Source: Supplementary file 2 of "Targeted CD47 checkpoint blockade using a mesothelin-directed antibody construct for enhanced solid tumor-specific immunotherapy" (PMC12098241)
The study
The authors build an antibody, called a LicMAb, that binds mesothelin, a protein on some solid tumours, and carries SIRPα domains that bind CD47, a "don't eat me" signal. They test how human immune cells act on tumour cells in its presence, compared with control antibodies.

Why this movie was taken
It belongs to the live-cell imaging of the organoid assay. Organoids grown from epithelial ovarian cancer patients are co-cultured with freshly isolated human NK cells; the assay uses about 5 NK cells per tumour cell, antibodies at 50 nM, and IL-2. The caption does not say which antibody or control is in this file, nor which patient line, so the treatment is unsure. Single panel, greyscale transmitted light (probably phase contrast), with no fluorescent marker visible. 100 frames, about 14 min apart if evenly spaced; the printed clock runs from 0:00:00 to 23:48:54 (h:min:s). Scale bar 200 µm.

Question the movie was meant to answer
Do the organoids change in shape or integrity over about a day in this assay, and if so, when and where in the field?

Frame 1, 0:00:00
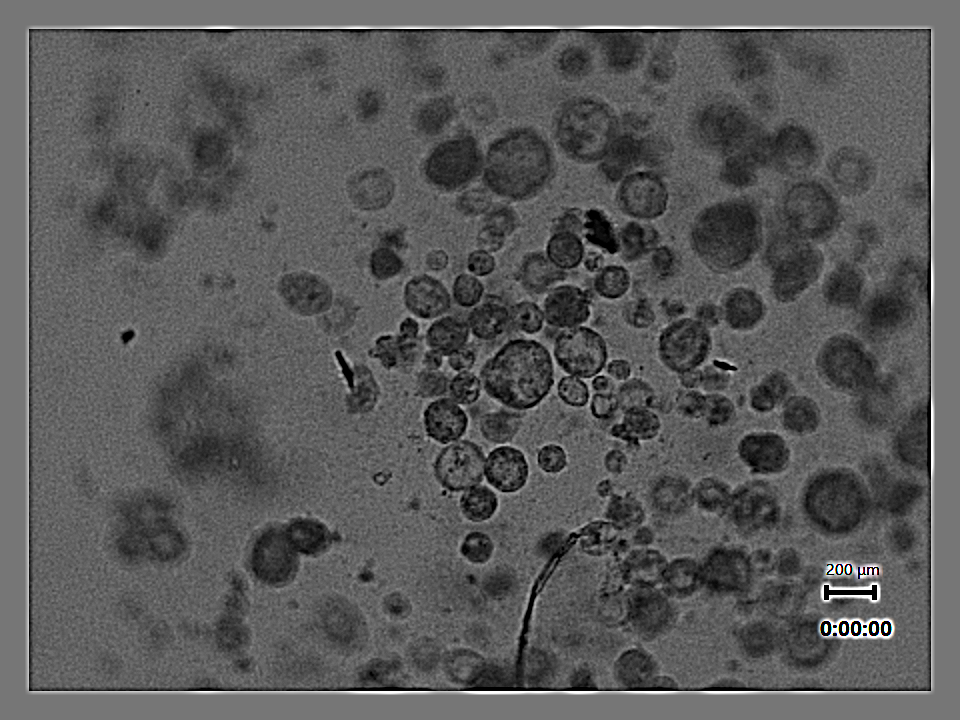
Ovarian cancer cells from a patient have organised into organoids, many still round and bounded by a continuous edge. Some have a paler interior inside a dark rim, suggesting an epithelial wall around a fluid-filled lumen. Others are uniformly dark and probably more solid, or filled with shed cells. Most span roughly 100-300 µm and lie at different depths, as expected in a 3D gel, so blurred outlines here mean distance from focus, not damage.

The rounded shape depends on cell-cell junctions, cortical tension and, in hollow organoids, ion-driven fluid retention; killing enough wall cells should make it sag, roughen or fragment. NK cells could do this by releasing perforin and granzymes at contact. An antibody bound to mesothelin can strengthen the attack by engaging CD16 on NK cells through its Fc, while the SIRPα domains add binding to CD47. CD47 blockade is best known for releasing phagocytes, so Fc-driven killing is the likelier main route here. Whether this well received the LicMAb or a control is unknown.

At the start, most focused organoids look intact, although a few central clusters are already irregular. NK cells, under 10 µm across, cannot be identified among the fine specks, so contact and killing cannot yet be judged.

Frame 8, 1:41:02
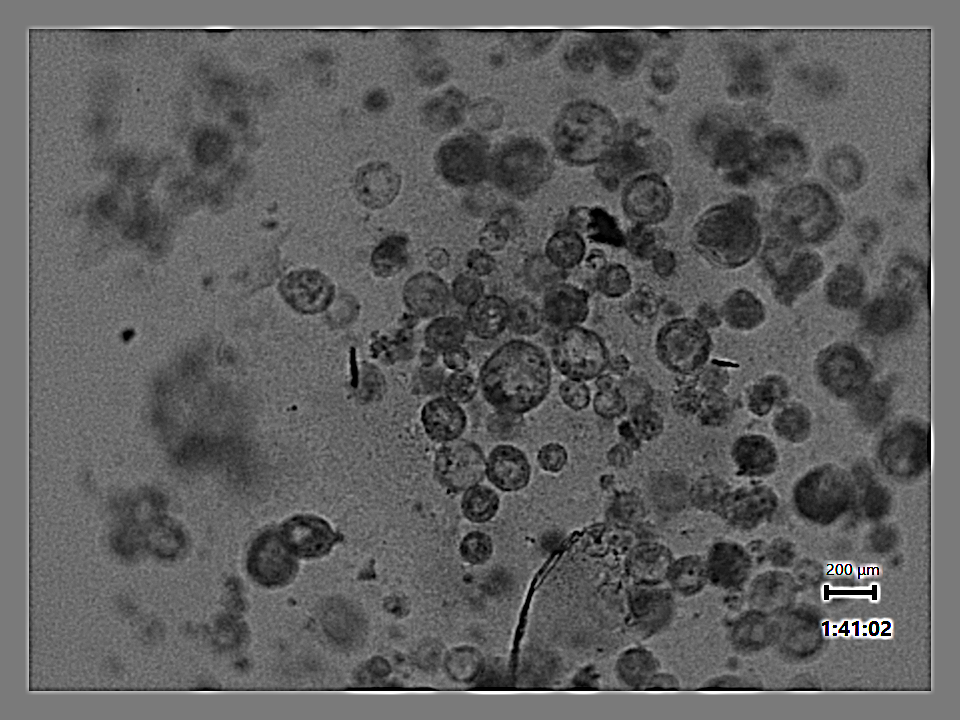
The space between the central tumour organoids begins to darken within the first hour, while most organoids keep their walls. A fine suspension of NK cells settling toward this group would do this, though single cells are barely resolved and debris could contribute.

A few small clusters that were irregular from the start look grainier, left of the centre and in the right-central group, and an elongated clump farther down that side comes into view with a rough outline. Tumour cells rounding up or detaching could explain this, but NK cells on the surface, earlier damage or a focus change fit as well. The large central hollow organoids remain round with continuous rims, so their epithelium still holds its shape.

The lower-left organoid widens from about 165 to 190 µm and its interior turns paler. Fluid entering a lumen is the likely cause, although its rim also comes into focus.

Many organoids, especially on the right, shift tens of micrometres toward the centre, mostly in the first hour, and inert debris turns too. The gel or medium is probably settling, so sharpening or fading at the periphery is not growth or death.

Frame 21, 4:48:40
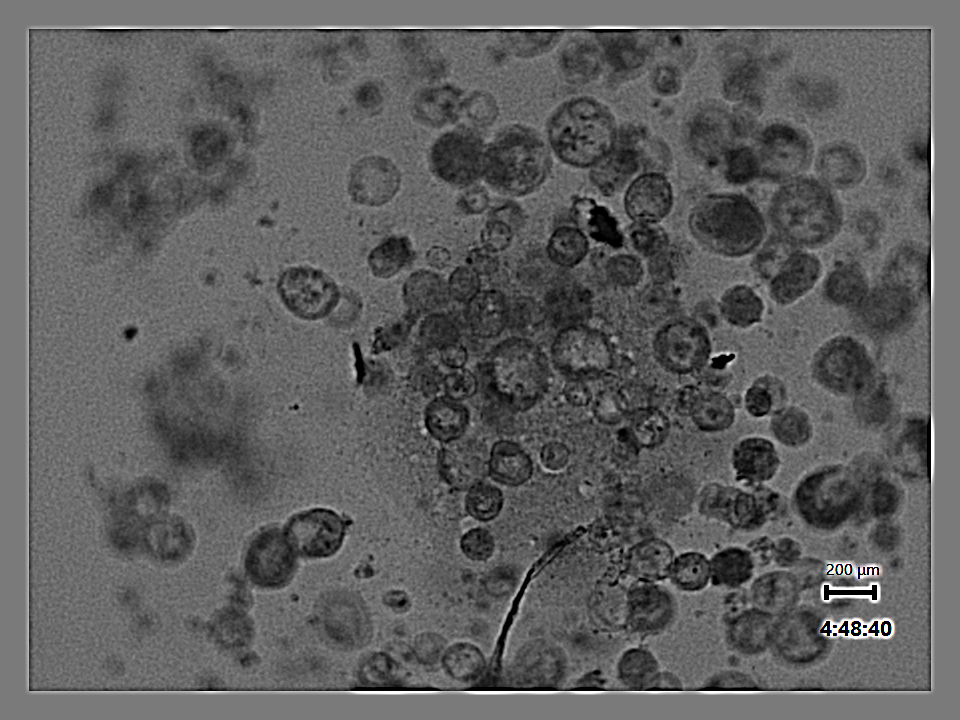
A fine granular layer spreads around the central tumour organoids, darkening steadily from the first hour rather than arriving suddenly; about half of the change so far was present by roughly 2:10. The grains are near the size expected of single lymphocytes, and NK cells outnumber tumour cells about five to one here, so NK cells settling or crawling into this region are a likely source. A few hours is too short for proliferation to explain it. Debris from dying tumour cells is the main alternative. The medium outside stays clearer.

The largest central hollow organoid loses its crisp rim by about 3:20 and stays fuzzy, but keeps its pale interior and most of its size. NK cells coating its wall, overlying grains or a focus shift could do this. The slightly smaller hollow organoid beside it widens from about 220 to 240 µm, which suggests that its wall still holds fluid. A smaller hollow organoid below becomes angular, perhaps from uneven wall tension.

The lower-left organoid, away from the grains, also keeps swelling, to nearly 220 µm.

One right-central grainy clump now shows a smoother, rounder outline, which favours focus or surface-attached cells over breakdown there.

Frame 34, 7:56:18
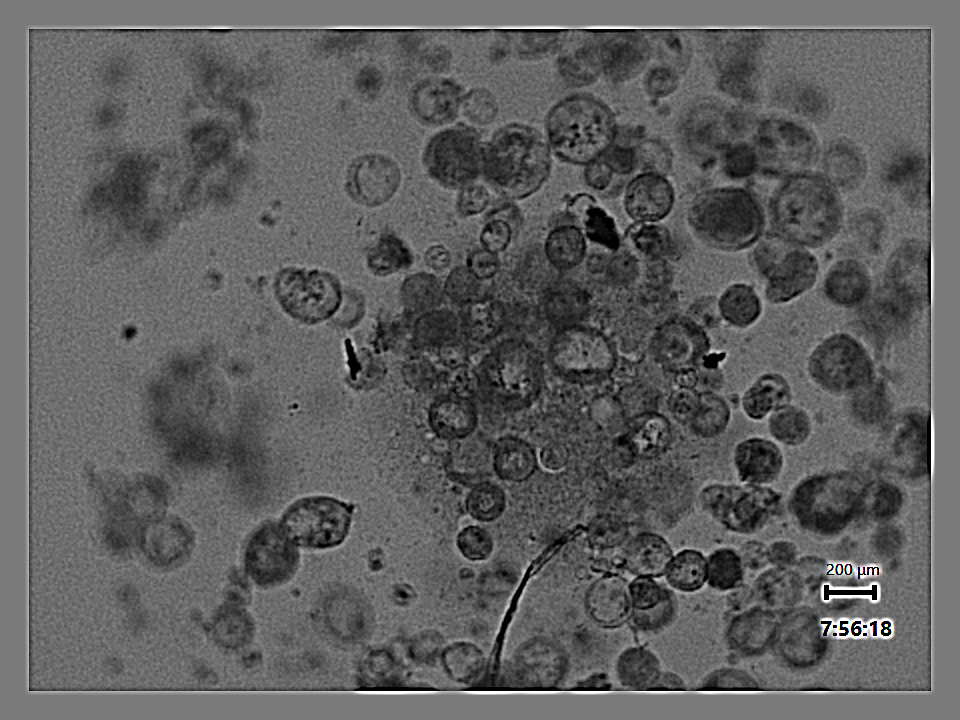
The two large hollow tumour organoids in the granular zone begin to diverge. In the larger one, the pale interior shrinks inside a thickening dark shell, losing about a fifth of its area since 4:48, and dark bodies appear within it. NK cells layering on the wall, tumour cells thickening or shedding into the lumen, or the organoid sinking out of focus could all produce this. Its neighbour instead widens further to about 250 µm around an enlarging pale interior, with a flat dark band along one side. That fits an intact epithelium still retaining fluid.

The granular layer between them darkens further but covers hardly more area than before, so material is thickening in place, probably NK cells with debris.

To the right, a dark organoid and its paler partner share one bean-shaped outline from about 7:00, and an elongated organoid with a blurred hollow neighbour looks heart-shaped at 7:56. Both pairs already overlapped earlier, so depth overlap explains them better than fusion, and no continuous lumen is seen.

The lower-left organoid reaches about 240 µm. The angular hollow organoid is round again, so early fluid loss there is unlikely.

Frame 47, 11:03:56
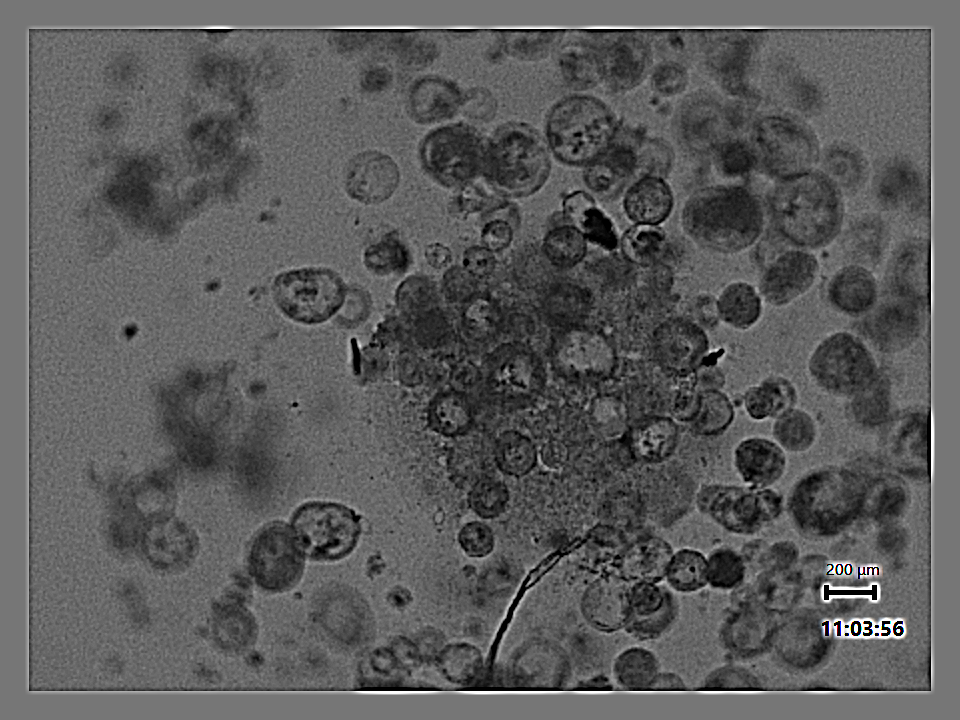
The larger central hollow organoid keeps losing its pale interior, now down by more than a third since 7:56, while its neighbour holds a wide pale lumen. Wall cells dying or shedding inward under NK attack would narrow a lumen like this, but a thicker NK coat or gradual sinking out of focus would look the same. The granular layer has nearly stopped spreading and darkens only slightly at its centre, so further loss of outline now needs more than new grains arriving.

The elongated organoid that looked heart-shaped shows a smooth oval by about 9:00, with the rim of its blurred neighbour still visible beside it. The small touching pair again shows two outlines. Both remain separate organoids that overlap in depth.

Away from the zone, the lower-left organoid widens to nearly 260 µm and becomes rounder, with a continuous rim and a clearer lumen containing dark clumps. Fluid retention fits, as ion secretion swells other epithelial organoids (PMC9171199). The pale organoid beside the fibre keeps a thin rim despite nearby grains. Blurred organoids at the far left begin drifting toward the centre. After eleven hours, possible damage remains local.

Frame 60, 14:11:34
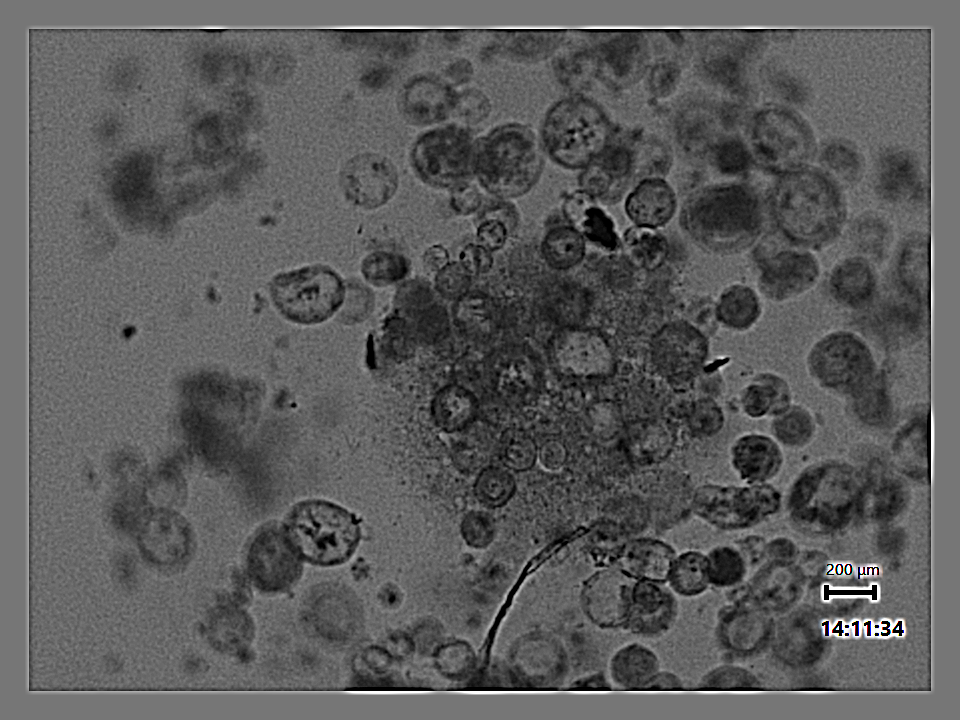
Within the granular zone, some tumour organoids are losing definition while others stay bounded, so any attack remains patchy. The larger central organoid retains only a small bright core with dark bodies in it, less than half its pale area at 11:04, while its neighbour's lumen stays wide and pale. Two organoids on the zone's right side also change: a hollow one keeps a pale interior until about 13:42, then turns dim and poorly outlined by 14:11, and a round one above it looks smaller and darker. Wall failure with fluid loss could do this, but the late, abrupt fading also fits a focus shift or overlying cells. Individual grains scatter farther along the left fringe, probably NK cells moving outward, or debris.

The organoid by the fibre shows a smooth, continuous rim, so nearby grains have not visibly damaged its wall. The oval outside the zone is indented again, as expected if a neighbour lies behind it.

In the lower-left organoid, now about 280 µm wide, dark internal material gathers into a branched clump while the wall stays intact. Shed or dead cells are probably aggregating in its lumen, which needs no NK attack.

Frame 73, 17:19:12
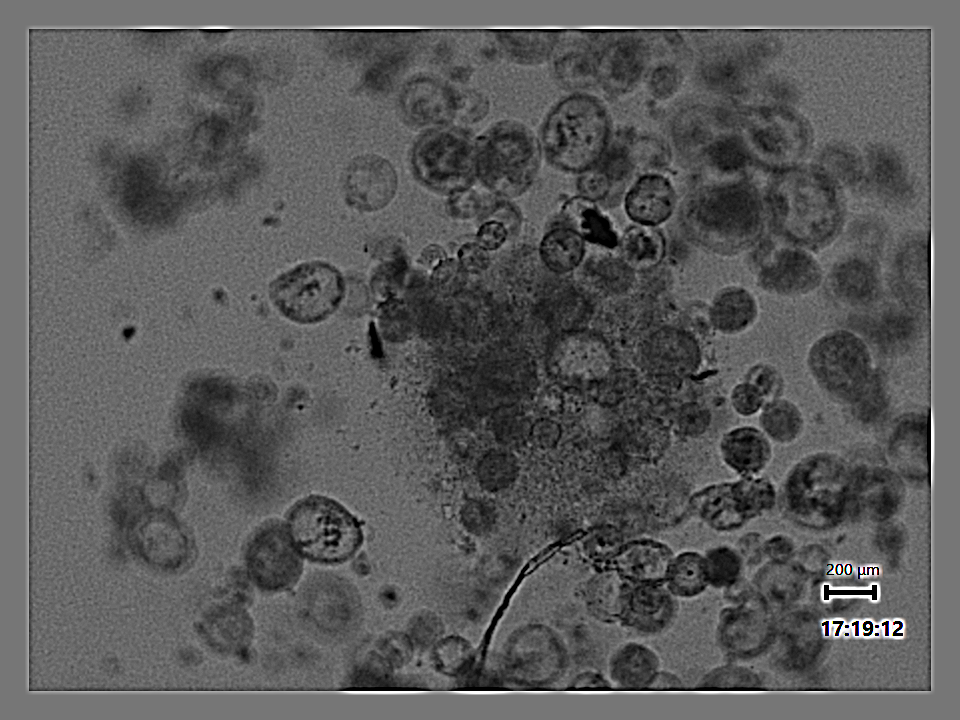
Tumour organoids in the left half of the granular zone lose their separate outlines and blend into one dark, granular mass, mostly between about 14:40 and 15:52. The larger central hollow organoid is among them: the last of its bright core dims at 14:40 and is gone by about 15:09. NK cells packing over and between the organoids, with wall cells dying and shedding, would produce this. However, small organoids along the lower edge also lose their crisp rims, so local sinking or a thicker covering could hide intact walls. At the upper left, a separate dark organoid gives way to a rough clump against the mass, either breaking up or being drawn in.

The neighbouring hollow organoid keeps its pale interior and a width near 270 µm, so losses remain selective even within the zone.

The pale organoid beside the fibre loses its continuous rim after 15:09 and is grainy at the end. Lasting damage, attached cells and a focus change cannot yet be separated.

Outside, most organoids stay bounded, and the lower-left one has stopped widening. The indented oval is smooth again and the small touching pair resolves into two spheres, as expected of separate organoids overlapping in depth.

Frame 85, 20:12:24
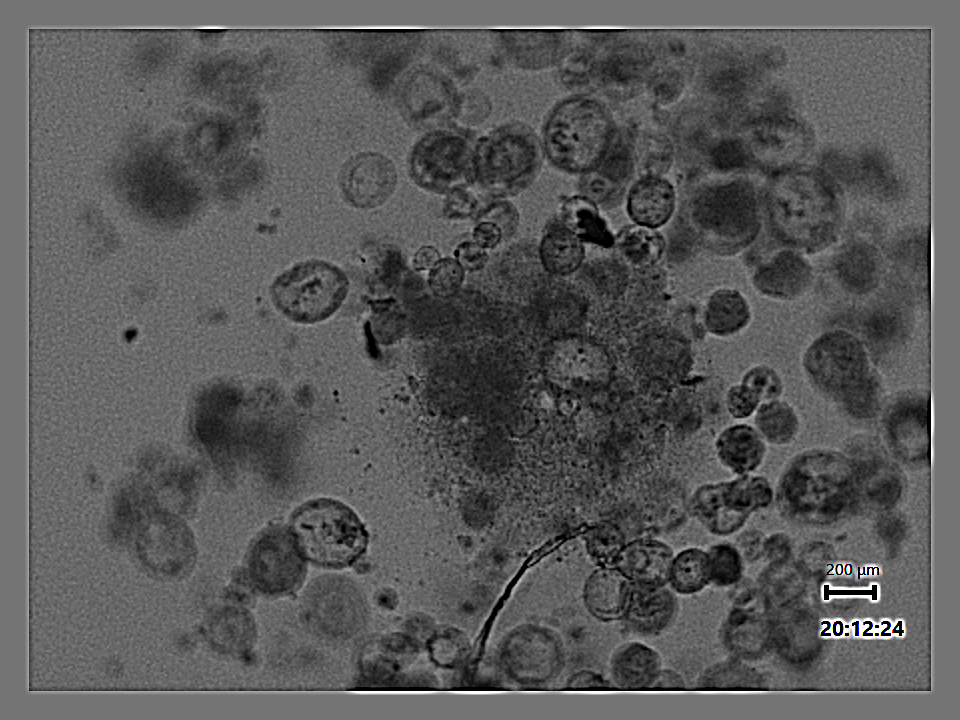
Tumour organoids outside the granular zone still keep their walls after twenty hours, while those within it become harder to tell apart. Two dark organoids at the zone's lower left blur into the grains, the left mass darkens further, and the rim of a bounded organoid on the right side fades mainly at the end. NK cells packing around them and killing wall cells remains possible. The larger central organoid does not reappear within the mass. Its hollow neighbour keeps a pale interior, though a smaller one than at 17:19, inside an outline of unchanged width, so covering grains are likelier than collapse. Small organoids along the upper edge sharpen meanwhile, so different depths coming into focus could explain part of these changes.

The pale organoid beside the fibre again shows a thin, continuous rim, clear by about 18:17, so its grainy appearance at 17:19 was not lasting damage.

In the lower-left organoid, the dark internal clump ends up toward the right side, within an intact wall. Loose shed or dead cells shifting in the lumen would do this without wall damage.

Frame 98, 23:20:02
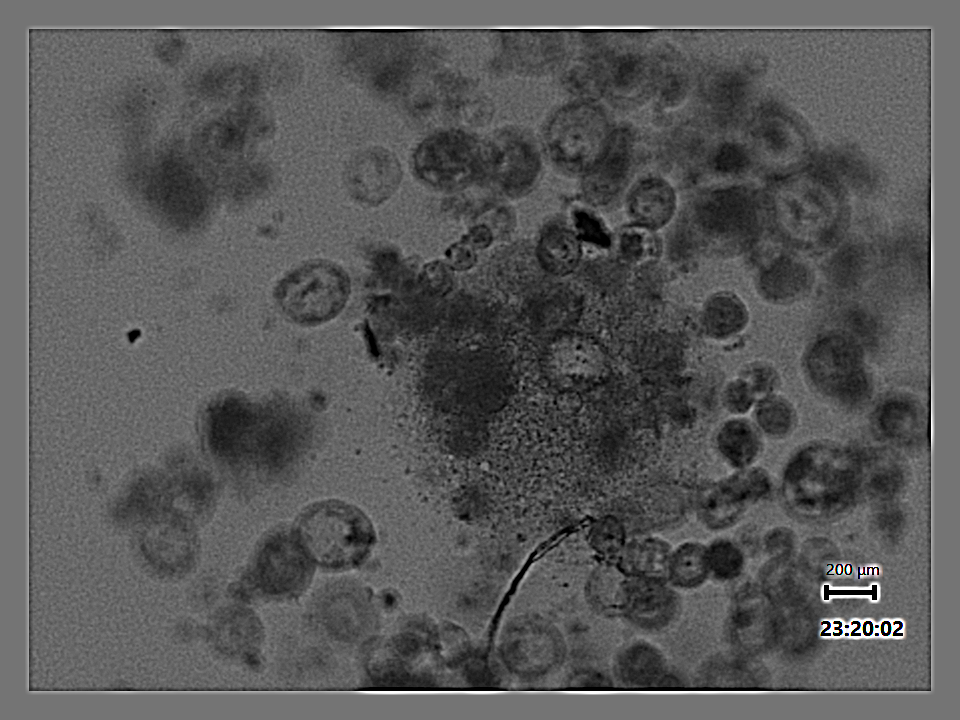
Most tumour organoids outside the granular zone still hold their shape after more than 23 hours, so this well shows no field-wide breakdown. Rims soften across much of the field, including on organoids far from the grains. A slow focus change or gel settling explains that better than simultaneous killing. Blurred organoid groups on the left also drift some 25-50 µm toward the zone, so the surrounding gel or medium is moving inward, by sagging or perhaps by cell traction.

Inside the zone, the dark organoid on the right side, whose fading rim I noted earlier, merges gradually into the grains by 23:20. NK cells packing over its wall, with some tumour cells dying and shedding, would fit, but the general loss of focus weakens this reading. The dark mass on the left, which contains the larger central organoid, persists without separate outlines returning, while the hollow neighbour beside it keeps its pale interior.

A few grains now lie beyond the zone's right edge, below a round organoid that stays bounded. They could be NK cells crawling outward or debris, and no effect on that organoid is visible. The lower-left organoid keeps its wall, with the dark clump still toward its right side.

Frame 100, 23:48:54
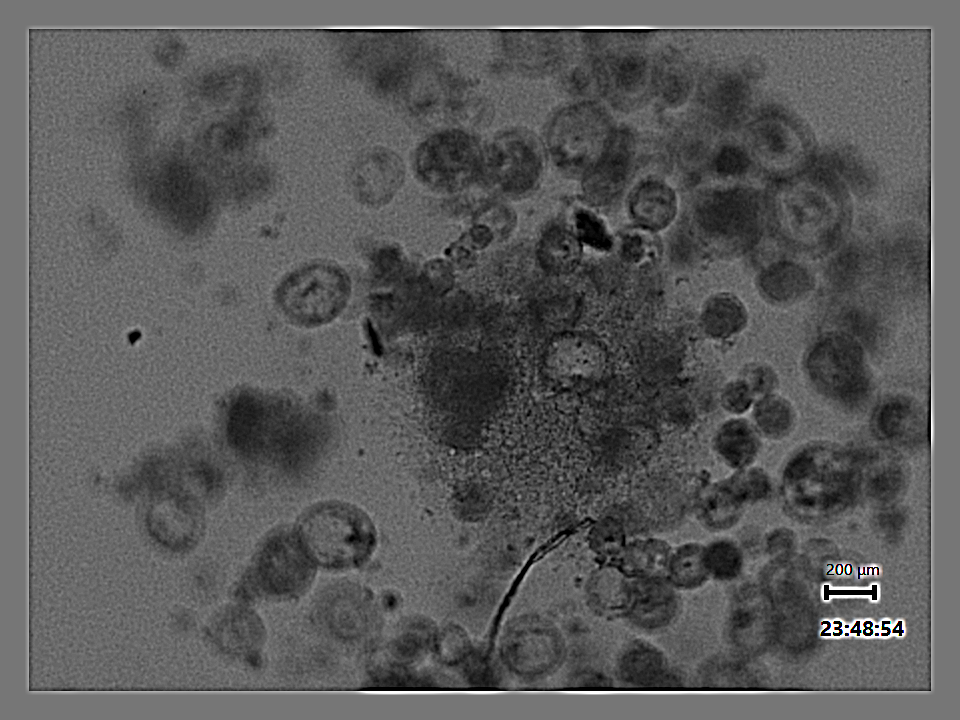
The tumour organoids show no clear new breakdown in the last half hour, and those outside the granular zone end the day mostly bounded. The blurred dark pair to the left moves about 50 µm toward the centre as one unit while its hollow neighbour's rim sharpens, as gel or medium shifting would produce; organoids do not normally crawl this way.

Inside the zone, the hollow organoid beside the dark mass now shows a clearer rim around its pale interior, so its wall has probably persisted through the day. This does not rescue its larger neighbour, which remains lost in the mass. Grains along the left fringe fade together while the layer below becomes more mesh-like; a focus shift explains this better than NK cells leaving or dying within minutes.

The dark mass still shows no separate walls. The clearest lasting change in integrity is therefore this local accumulation and loss of outlines, which NK killing could explain but this unlabelled movie cannot prove, nor link to the LicMAb.

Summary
Patient ovarian cancer cells form solid or hollow organoids, whose shape depends on cell junctions, cortical tension and, in hollow ones, retained fluid. NK cells can break walls by delivering perforin and granzymes at contact. A mesothelin antibody could recruit them through CD16, but the treatment here is unknown.

At 0:00 most focused organoids were bounded. A granular layer, probably NK cells mixed with debris, darkened the central group steadily from the first hour, reached nearly its full extent by 4:48 and most of its density by about 8-11 h.

Two large central hollow neighbours then had opposite fates. The larger lost its rim by about 3:20; its pale interior shrank from before 7:56 and vanished near 15:00, as organoids on the zone's left side merged into a dark mass whose separate walls never reappeared. The other widened from about 200 to 270-285 µm and kept a pale interior and a visible rim at 23:48. Outside the zone most organoids stayed bounded, and several swelled. The apparent loss beside the fibre reversed, and pairs that seemed joined were overlapping, so focus or covering cells caused part of the change.

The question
Partly answered. Organoids change in two ways. Lasting loss of outlines is confined to the central granular zone, mainly its left half; compare 0:00 (separate organoids), 4:48 (grains and first fuzzy rims), 11:03 (shrinking pale core), 15:09 (core gone), and 20:12 and 23:48 (dark mass). Swelling of hollow organoids occurs inside and outside the zone, fastest before about 14 h. No widespread breakdown appears within the day, unlike the complete disintegration reported for pancreatic cancer organoids given NK cells with avelumab or trastuzumab (PMC10375290).

Loss of integrity in the zone is possible but not proven, because overlying cells and sinking out of focus can hide intact walls. No individual NK contact or tumour-cell death is resolved, and without a known treatment or a matched control the movie cannot link the change to LicMAb.

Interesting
1. Several hollow organoids swell while others do not. The lower-left one goes from about 165 to 280 µm in mean diameter by 14:11, then nearly stops; the upper-left one from about 190 to 265 µm by 20:12; a hollow one near the top stays near 195 µm, so this is not a change in magnification. Fluid secretion into the lumen is likelier than proliferation at this speed; ion-driven swelling is known in other epithelial organoids (PMC9171199). I am confident of the enlargement, less of its cause. Ion-transport inhibitors, z-stacks and a no-NK control would test it.

2. The adjacent large central organoids diverge over hours: one loses its pale core while the other swells. Differences in mesothelin, CD47, HLA class I or NK coverage could explain this, but so could one sinking below focus. Confidence in the cause is low. Labelled NK cells, a death dye and z-stacks, followed by staining of the same organoids, would help.

3. Organoids around the zone shift toward it. A blurred group on the left moves roughly 250 µm, mostly after 8 h, whereas a debris speck farther left moves only about 25 µm, so the motion is not uniform. The gel may be sagging, or cells may be pulling it inward. I am moderately confident of the movement but not of the cause. Embedded beads, cell-free gels and myosin inhibition would separate these.

